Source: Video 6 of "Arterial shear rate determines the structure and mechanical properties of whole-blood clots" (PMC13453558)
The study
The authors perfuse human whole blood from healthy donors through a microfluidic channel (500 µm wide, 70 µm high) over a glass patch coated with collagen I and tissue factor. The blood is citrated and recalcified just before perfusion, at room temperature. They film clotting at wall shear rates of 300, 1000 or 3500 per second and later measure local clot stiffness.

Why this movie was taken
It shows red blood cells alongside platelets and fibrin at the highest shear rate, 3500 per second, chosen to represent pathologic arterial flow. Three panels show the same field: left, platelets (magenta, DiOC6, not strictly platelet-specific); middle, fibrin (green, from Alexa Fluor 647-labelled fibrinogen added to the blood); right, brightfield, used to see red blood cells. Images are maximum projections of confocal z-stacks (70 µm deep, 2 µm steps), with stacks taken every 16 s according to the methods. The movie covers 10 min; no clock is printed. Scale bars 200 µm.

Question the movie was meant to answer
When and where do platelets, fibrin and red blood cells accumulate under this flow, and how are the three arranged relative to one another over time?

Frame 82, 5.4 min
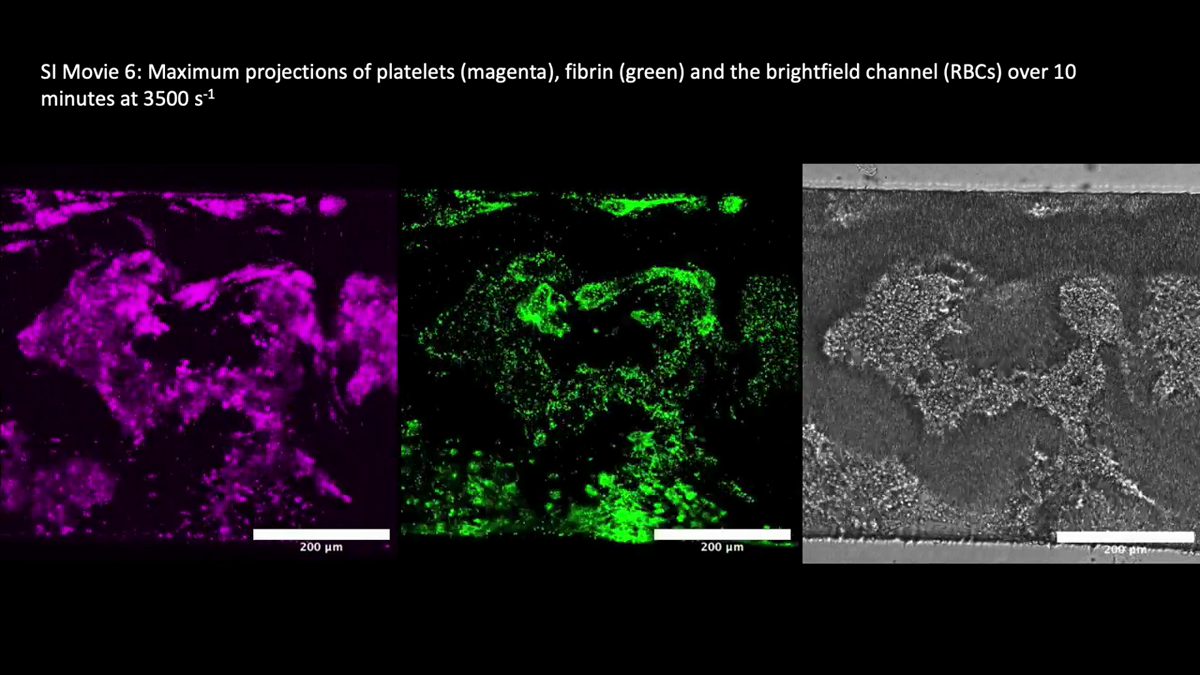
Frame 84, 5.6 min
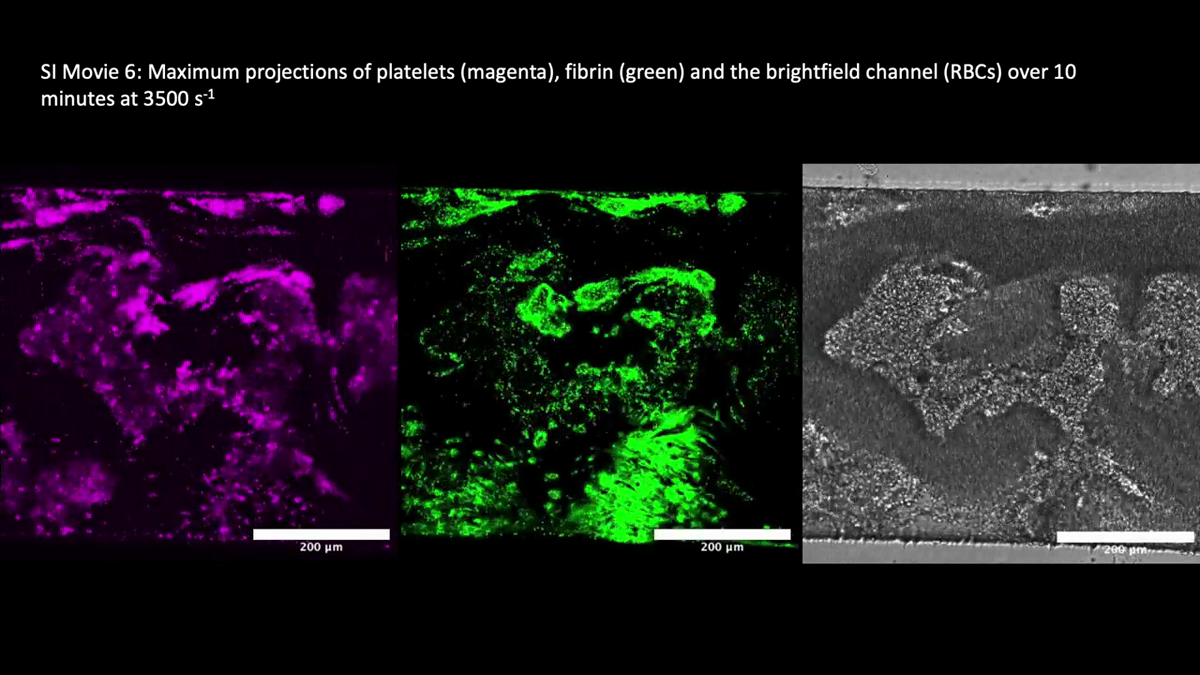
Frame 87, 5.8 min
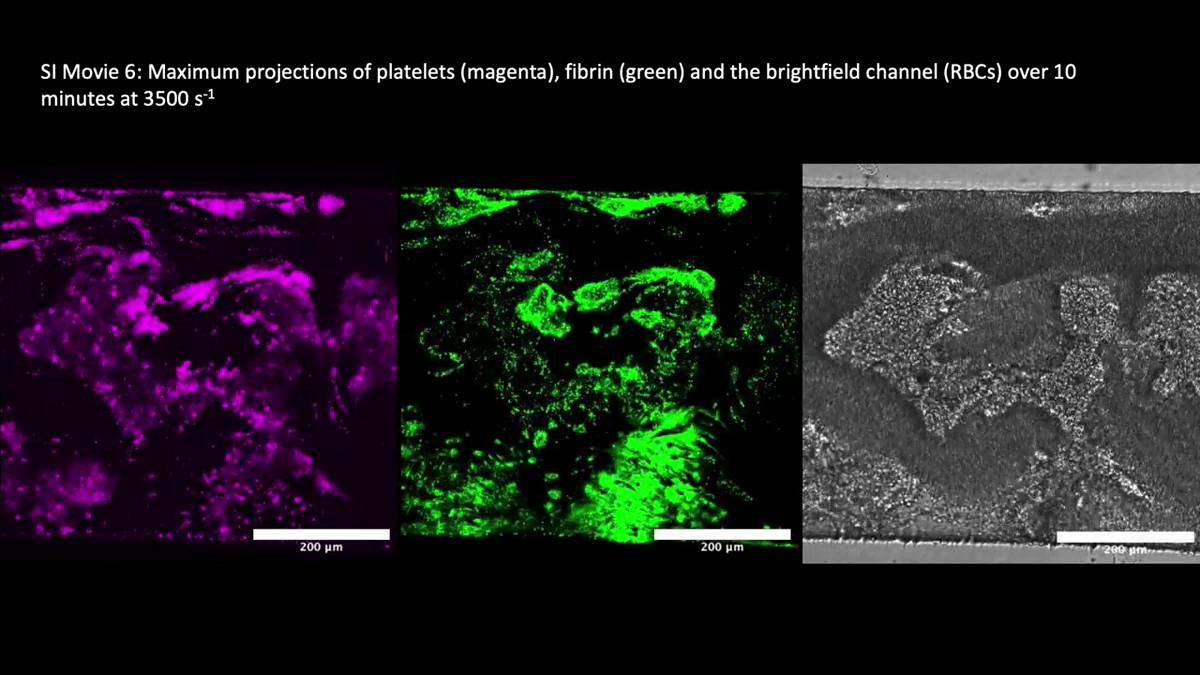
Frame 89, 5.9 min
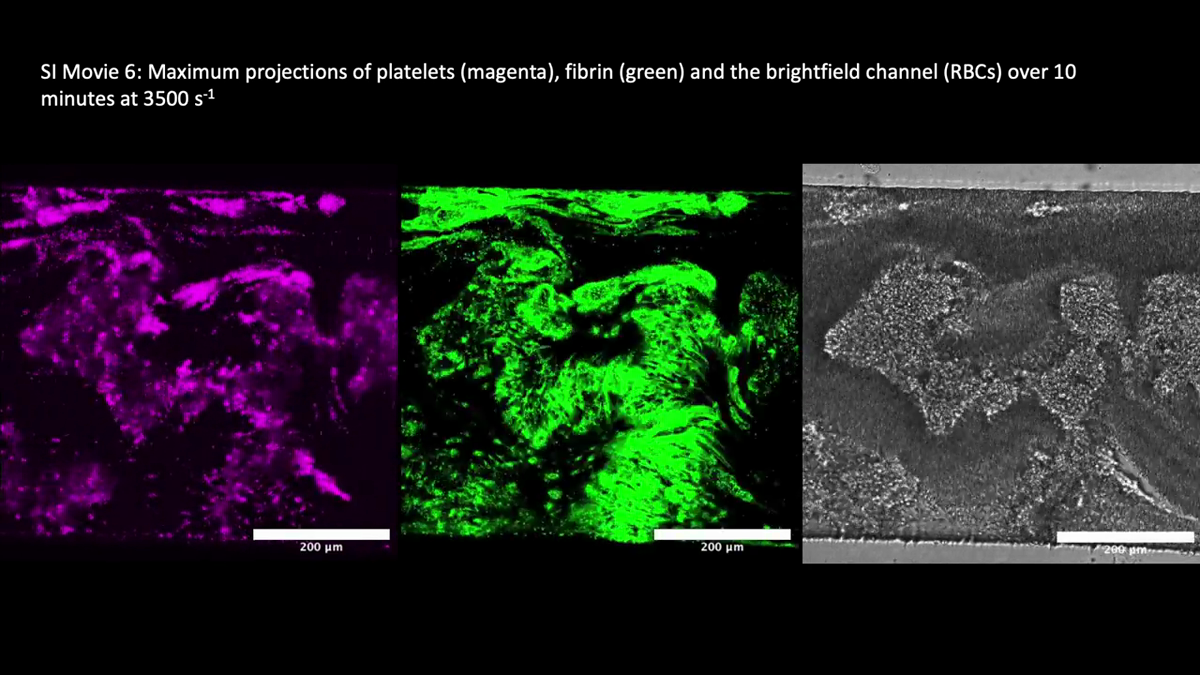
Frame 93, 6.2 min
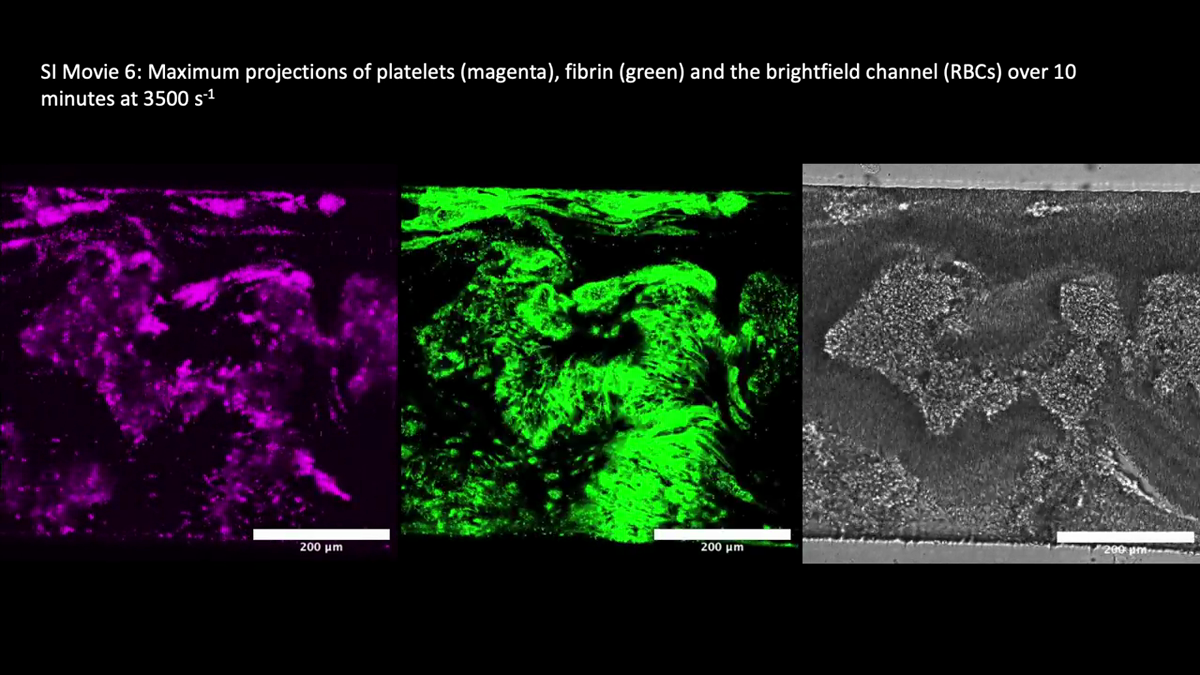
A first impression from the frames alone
Early fibrin forms bright shells around compact platelet clumps. Seen: at 5.4-6.2 min the pocket-corner and crest clumps carry a bright, nearly continuous fibrin rim around a punctate or dimmer interior, while the broad platelet mass beside them remains punctate. Known: in many injury models fibrin is concentrated in a tightly packed inner core near the tissue factor. Inference: here polymerisation seems to start at the clump surface, perhaps because dense packing limits fibrinogen entry or because the outer platelets are the procoagulant ones. Poor light or probe penetration into dense clumps could also make a hollow-looking rim, and a projection hides depth.

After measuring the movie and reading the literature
Fibrin brightens fastest at platelet clump edges
As fibrin appears in flowing blood, some compact platelet clumps brighten faster at the edge than in the middle: this is clear in one clump and weaker in a second in this film, and seen in most of the measured clumps in a film at lower flow.

Platelets settle first on collagen and tissue factor; fibrin follows. The first reader saw bright fibrin shells around rounded platelet clumps. What limits this claim comes first: single planes, a tracer, a packing measure and annexin V are unavailable, and the field as a whole shows no rim preference at 3500/s (rim ahead in 16/27 objects at best, p = 0.19).

Of three named clumps, one is clearly shell-like. In the oval crest clump the rim rose from 46 to 195 and the core from 63 to 123 between frames 71 and 86, with an unsaturated core, and the rim leads in the three middle steps when masks are redrawn each time. The pocket-corner clump is weak, leading in two of five steps. The right-hand crest is filled. The stated interval holds three distinct images. The bottom patch and upper wall brighten at the same time, and the broad left mass stays dim until frame 86 and rises by 91, so shells are not the only early sites.

The stronger evidence is at 1000/s. In mmc5, the rim gained more than the core in 32/36, 37/41 and 39/43 aggregates in three successive steps, and the direction holds at two other thresholds. Earlier steps show no reliable preference: 7/18 and 16/25. An apparent core-first phase in my previous version came mostly from masks drawn too late and is withdrawn. Final renderings in mmc3 show rims by eye; at 300/s aggregates are too small to test.

So what is seen is a faster gain at the edge once fibrin is forming, in these counted aggregates. That polymerisation begins at the surface is not shown. Slow fibrinogen supply to a dense interior is my preferred cause, about 50%, and is inference: a simulation of dense plugs predicts it (PMC13082137). Lost light or excluded label remains possible, though the oval core was visible beforehand and kept brightening. A wall standing on the coated glass is also possible: a closed dome should fill in a maximum projection, and Figure 1A and mmc3 hint at sparse fibrin on top.

The paper already says that fibrin originates at and surrounds platelet aggregates, and Figure 3C shows it. All six figures were viewed; supplementary pictures could not be displayed, only their legends read. What remains new is a small measurement of rim against core over time. The authors' existing z-stacks, measured plane by plane, would separate dome, side wall and optical loss.

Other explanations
1. Loss of light or exclusion of label in dense cores, about 18%. For: no tracer or single planes; label bound before compaction could be visible while new label is excluded. Against: the oval core was brighter than its rim before onset (rim:core 0.60-0.76, frames 52-71) and keeps brightening; in Fig. 1A platelet signal reaches the top colours at 3500/s, in another clot.
2. Procoagulant platelets at the surface, about 12%. Established idea, no annexin V here. Against: fibrin(ogen) overlapped poorly with annexin A5 on venous-shear thrombi (0.17).
3. Fibrin as a side wall standing on the tissue-factor glass, or around a clump reaching the ceiling, about 15%. For: a dome should look filled in a maximum projection; Fig. 1A rings have middle-depth colours and mmc3 shows clearer rims from one face. Against: the caption says fibrin covers the aggregates; orientation unverified. Can coexist with the main explanation.
4. Artefact of saturation, registration or masks, about 5%. Core unsaturated in the oval clump, panel offset refitted at 401 px, result kept across three thresholds in mmc5. A mask artefact did create my earlier 'core first' reading.

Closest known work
PMC13082137 (opened, passages) is nearest: simulated dense and medium plugs gel first at the periphery because fibrinogen supply limits monomer; loose plugs start at the wall. Same: edge ahead of interior. Different: simulation; packing is unmeasured here, and surface-first onset is not shown.
PMC13453558 (source, opened): same arrangement in words and figures; no radial timing.
PMC2861630 (opened, passages): fibrin(ogen) all over platelet thrombi at venous shear, low annexin A5 overlap; not edge-first.
PMC7368055 (opened, passages): fibrin fibres growing out of platelet thrombi in a flow assay.
PMC6748893 (opened, passages): arterial-shear model with a fibrin-rich inner core, a contrast.
PMC3562181 (search abstract only): fibrin in the centre and not the periphery in vivo, a contrast.
What is left as new: a rim-against-core gain in real flow movies, measured in one 1000/s movie and one clear clump at 3500/s.

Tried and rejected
Core-first, then rim: my first draft took this from mmc5 masks drawn on frame 92 and applied to earlier frames, when platelets had not yet filled the later rim. Redrawing masks on each starting frame left it significant only at the loosest threshold (72->77, rim ahead 4/29; 77->82, 11/30); at 50 it is 7/18 and 16/25, at 70 it is 4/6 and 8/12, none significant. The clearest spindle has rim 16, core 22 for 72->77, then 55 against 19. Withdrawn.
Field-wide rim rule at 3500/s: not found in any step or threshold. Right-hand crest as a shell: rejected. Saturation: rejected for the oval clump. Misregistration: rejected. 300/s as a negative control: unfair, aggregates too small.

